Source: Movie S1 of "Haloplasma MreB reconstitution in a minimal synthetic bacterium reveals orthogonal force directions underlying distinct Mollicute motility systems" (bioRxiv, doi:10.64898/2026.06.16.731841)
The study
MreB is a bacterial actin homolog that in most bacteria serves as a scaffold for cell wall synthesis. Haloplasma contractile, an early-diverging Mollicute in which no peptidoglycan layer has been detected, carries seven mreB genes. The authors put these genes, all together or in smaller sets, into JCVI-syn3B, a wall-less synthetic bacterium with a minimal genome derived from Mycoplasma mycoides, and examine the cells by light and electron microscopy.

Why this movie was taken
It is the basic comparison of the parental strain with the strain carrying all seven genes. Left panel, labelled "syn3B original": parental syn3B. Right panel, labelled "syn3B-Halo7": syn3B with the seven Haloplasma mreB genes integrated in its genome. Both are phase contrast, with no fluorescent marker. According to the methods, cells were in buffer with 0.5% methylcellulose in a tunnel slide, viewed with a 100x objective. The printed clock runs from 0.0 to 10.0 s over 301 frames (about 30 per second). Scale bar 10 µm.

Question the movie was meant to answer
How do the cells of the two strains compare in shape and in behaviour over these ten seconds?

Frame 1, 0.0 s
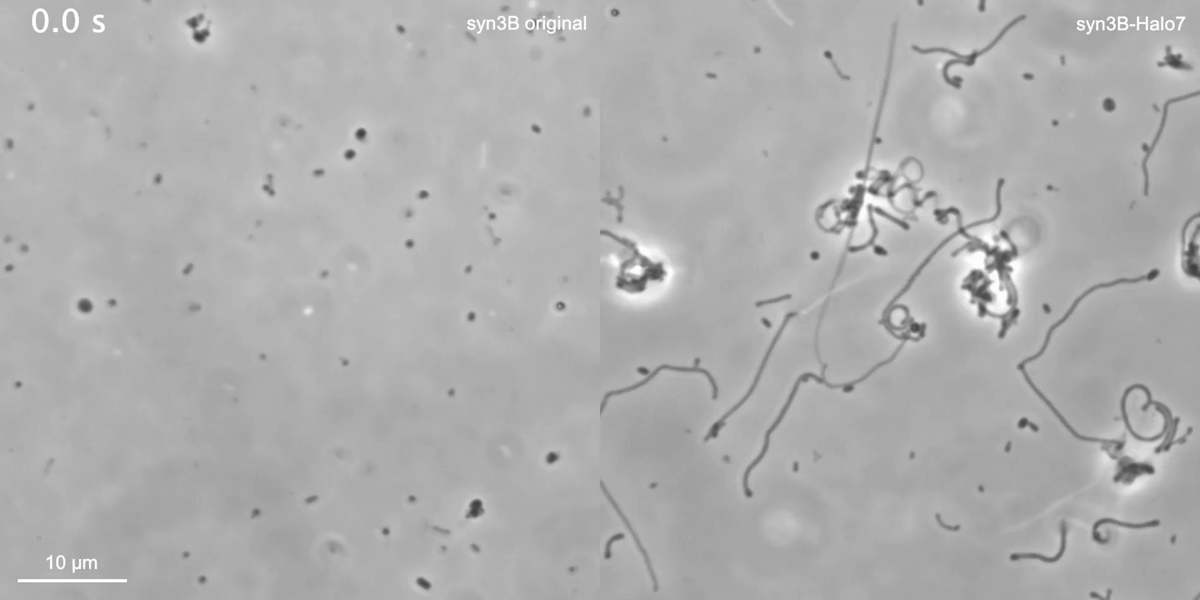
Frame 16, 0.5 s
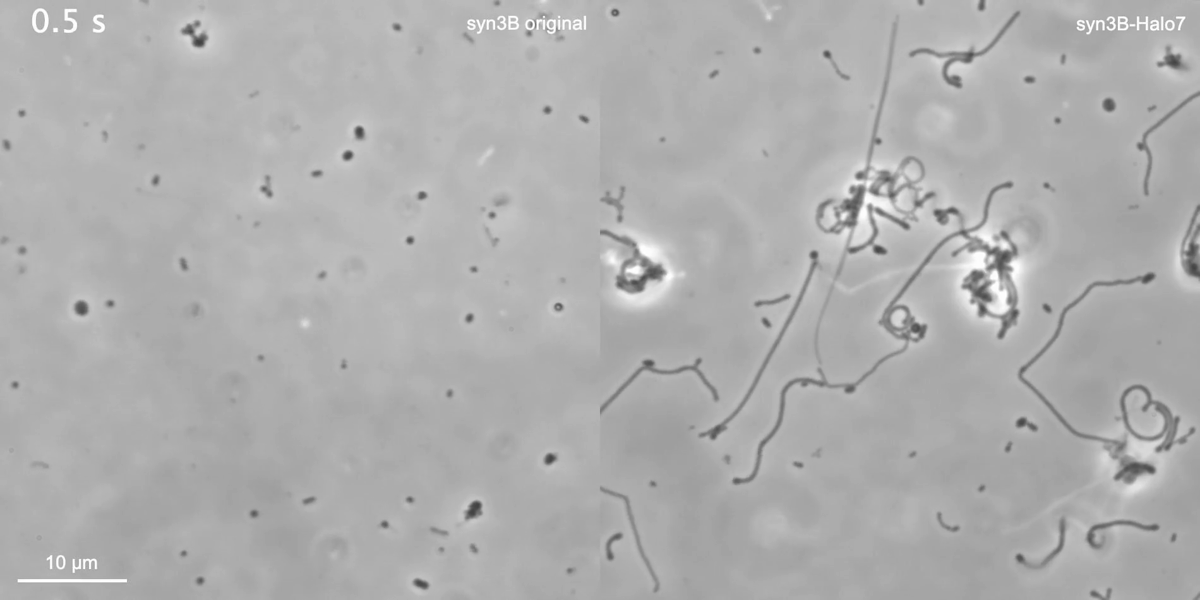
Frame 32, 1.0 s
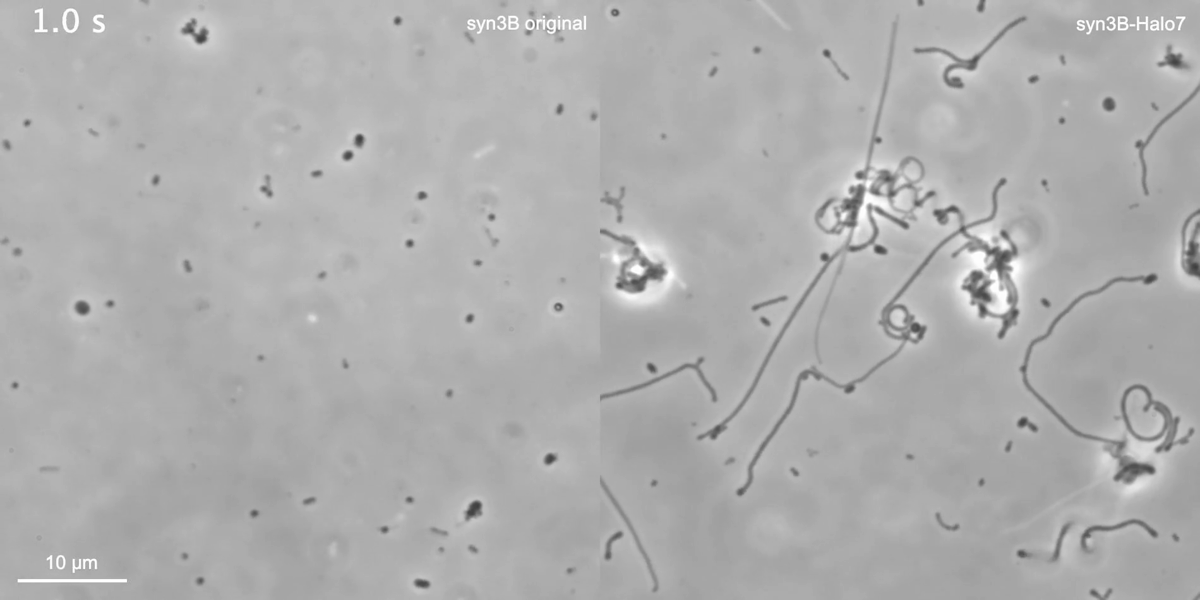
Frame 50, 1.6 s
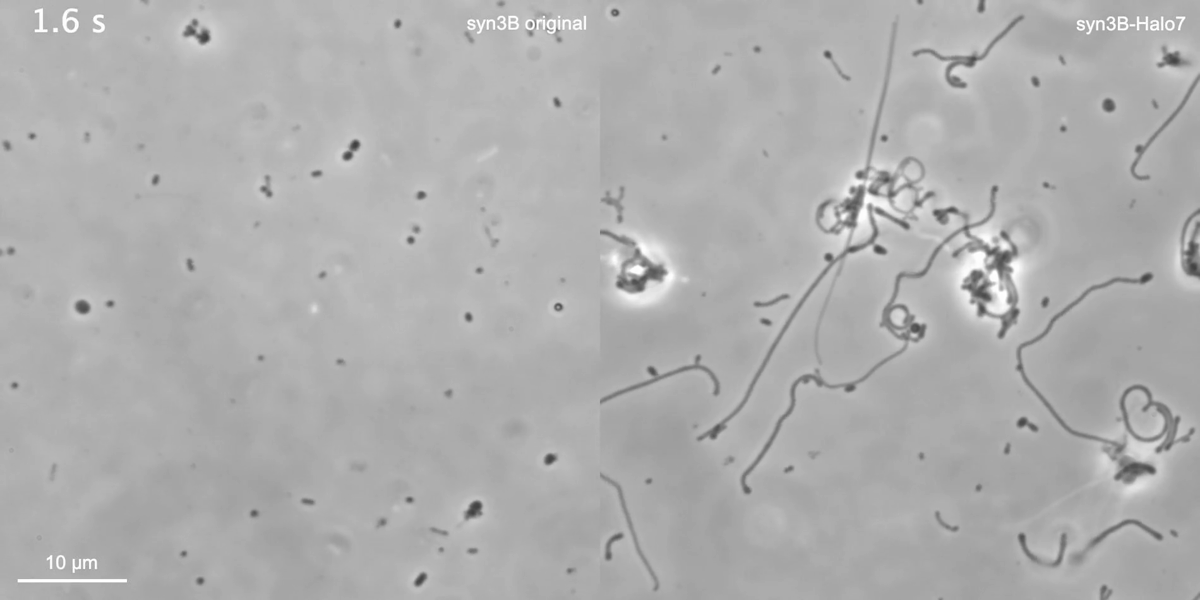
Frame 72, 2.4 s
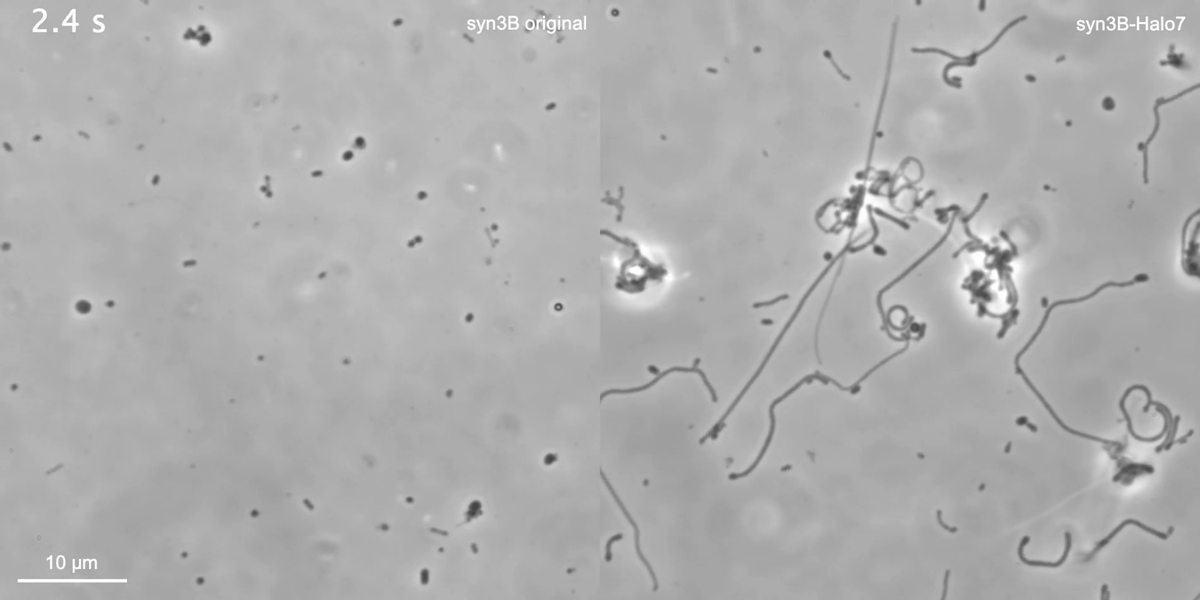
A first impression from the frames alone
Sharp bends travel along wall-less minimal cells at about 10 µm/s. Seen: corners move many micrometres past buds, bulges and attachment points that move much less, and straight bodies gain new corners throughout the 10 s. The parental cells show no bending. Established: Spiroplasma swims with travelling kinks at about 10-12 µm/s (PMC6244147) and has a fibril protein as well as MreBs. According to the background, this strain adds only mreB genes to syn3B. Inference: the Haloplasma MreBs may be enough to make and move kinks without fibril or any dedicated motility apparatus. This may be the authors' main result, but the travelling of the bends, rather than movement in general, is the part that constrains mechanism.

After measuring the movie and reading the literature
Bends run along bacterial threads, as reported
Wall-less minimal bacteria given Haloplasma actin-like genes send sharp bends along their bodies at up to about 10 micrometres per second, which the source paper already reports; 4 of 37 travelling bends that I tracked in three threads seemed to turn back midway, but only one of the four is free of an obvious alternative.

What this movie cannot test comes first: it has no mutant, no energy block and no passive thread as long as the moving ones. Cause rests on the authors' experiments.

Seen: in the Halo7 panel, bends travel in 2 of the 3 threads the first reader named; the third traced poorly. The clump-rooted thread is the best case. Its length is constant within about 2% over 301 frames, and a bulge on it stays 11-13.4 µm from the root while bends go by. The bent state moves, not the body. Of 21 tracks there, 9 contain a run at 7.9-13.2 µm/s; 12 do not, and the median over short windows is 5.5 µm/s. Thus 10 µm/s is a running speed. No frames are repeated and drift is negligible. With one rule, 37 of 69 tracks in three Halo7 threads move at least 3 µm, against 0 of 4 in three non-moving elongated cells, though these are much shorter. Travelling bends or loops are also seen in S3, S4 and S5.

This is the main result of the source paper. It names the movement curve displacement (81.6% of 87 cells), marks it in this field (Fig. 2B) and plots speeds around 10-12 µm/s (Fig. 4F). ATPase-site mutants of B1-A1 elongate but do not move (Fig. 3E), and ribbons of filaments are shown by electron microscopy (Fig. 5). That the MreBs drive the travel is therefore well supported by genetics, within this host. Spiroplasma MreBs were already known to act in related cells without fibril.

What may be left: some bends appear to turn back. I found 4 such turns among 37 moving bends. Raw frames weaken two: one turn happens as the corner touches a neighbouring rod, another while the thread leaves focus. A third lies close to a second bend. One turn remains. In one S5 thread, eight bends of one sign start 9-10 µm from the clump beside a bud, at intervals of 0.47-0.73 s, before the rhythm slackens. I found neither described in the passages read; the Supplementary Text was not available, and Spiroplasma is known to reverse kink travel.

Inference only: the ribbon might carry curvature either way and have local start sites. Contacts, buds and held ends are plain rival causes. Free, bud-less threads filmed with start sites and turns mapped would decide. As handed on, the finding is real and ordinary for this paper.

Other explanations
1) Passive thermal bending or flow, about 0.04: against it, steady multi-micrometre runs in both directions and 0 of 3 non-moving cells with travelling bends. But those controls are only 5-8 µm long, one clip each, so a passive thread of 28-39 µm was not tested. Curvature SD alone does not separate well: non-moving 0.03-0.09, long rooted Halo7 thread 0.13, other moving threads 0.22-0.36 per µm. 2) Body sliding through a fixed bend, about 0.02: bulge wanders only about 2.4 µm; tested in 1 thread. 3) Rotation of a rigid bent or helical thread seen in projection, about 0.07: against it, isolated corners with straight lengths between; for it, parts of the riser leave focus, so out-of-plane motion is real. 4) Spiroplasma-type helicity switching, about 0.1: no helix in the straight lengths, but handedness cannot be read here. 5) Splices, drift: excluded.

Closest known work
Nearest: the source preprint 10.64898/2026.06.16.731841 (opened): same strain, movie, travelling bends and speed. Left as new: only possible reversals and one repeating bend train. PMC8432965 (opened, passages): review; Spiroplasma sometimes reverses the direction of kink travel, and intervals of kink production are defined; it does not say in those passages that one kink turns back mid-body. PMC9710875 (opened, passages): two Spiroplasma MreBs give helicity-switching swimming in syn3B. PMC9663586 (opened, abstract passages): MreB5 alone gives helicity and kink propagation in Mycoplasma, so independence from fibril was known for Spiroplasma MreBs. PMC6244147 (opened, passages): travelling kink pairs; the 10-12 µm/s cited by the first reader was not verified. PMC7099143 could not be opened. PMC13310574, PMC13310577: openings only.

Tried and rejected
Curvature SD as the test for movement: rejected; failed traces (B1-C2 0.28, C2-A3-B4 0.34) score like moving cells, and the long rooted thread scores near a control. The C2 control also has a sudden change of trace at about 2.4 s. Static loop in the same field: path took a shortcut after 5 s, not counted. Lower thread: mostly standing curvature, with path jumps; not evidence for travel. Parental cells as passive control: no threads. Reversal 'at equal speed and curvature' in the riser: withdrawn as a headline after raw frames showed contact and loss of focus. 'Run to the clump' for the S5 train: narrowed. 2.8 µm as a speed: rejected. S5 was read at 15 frames/s.

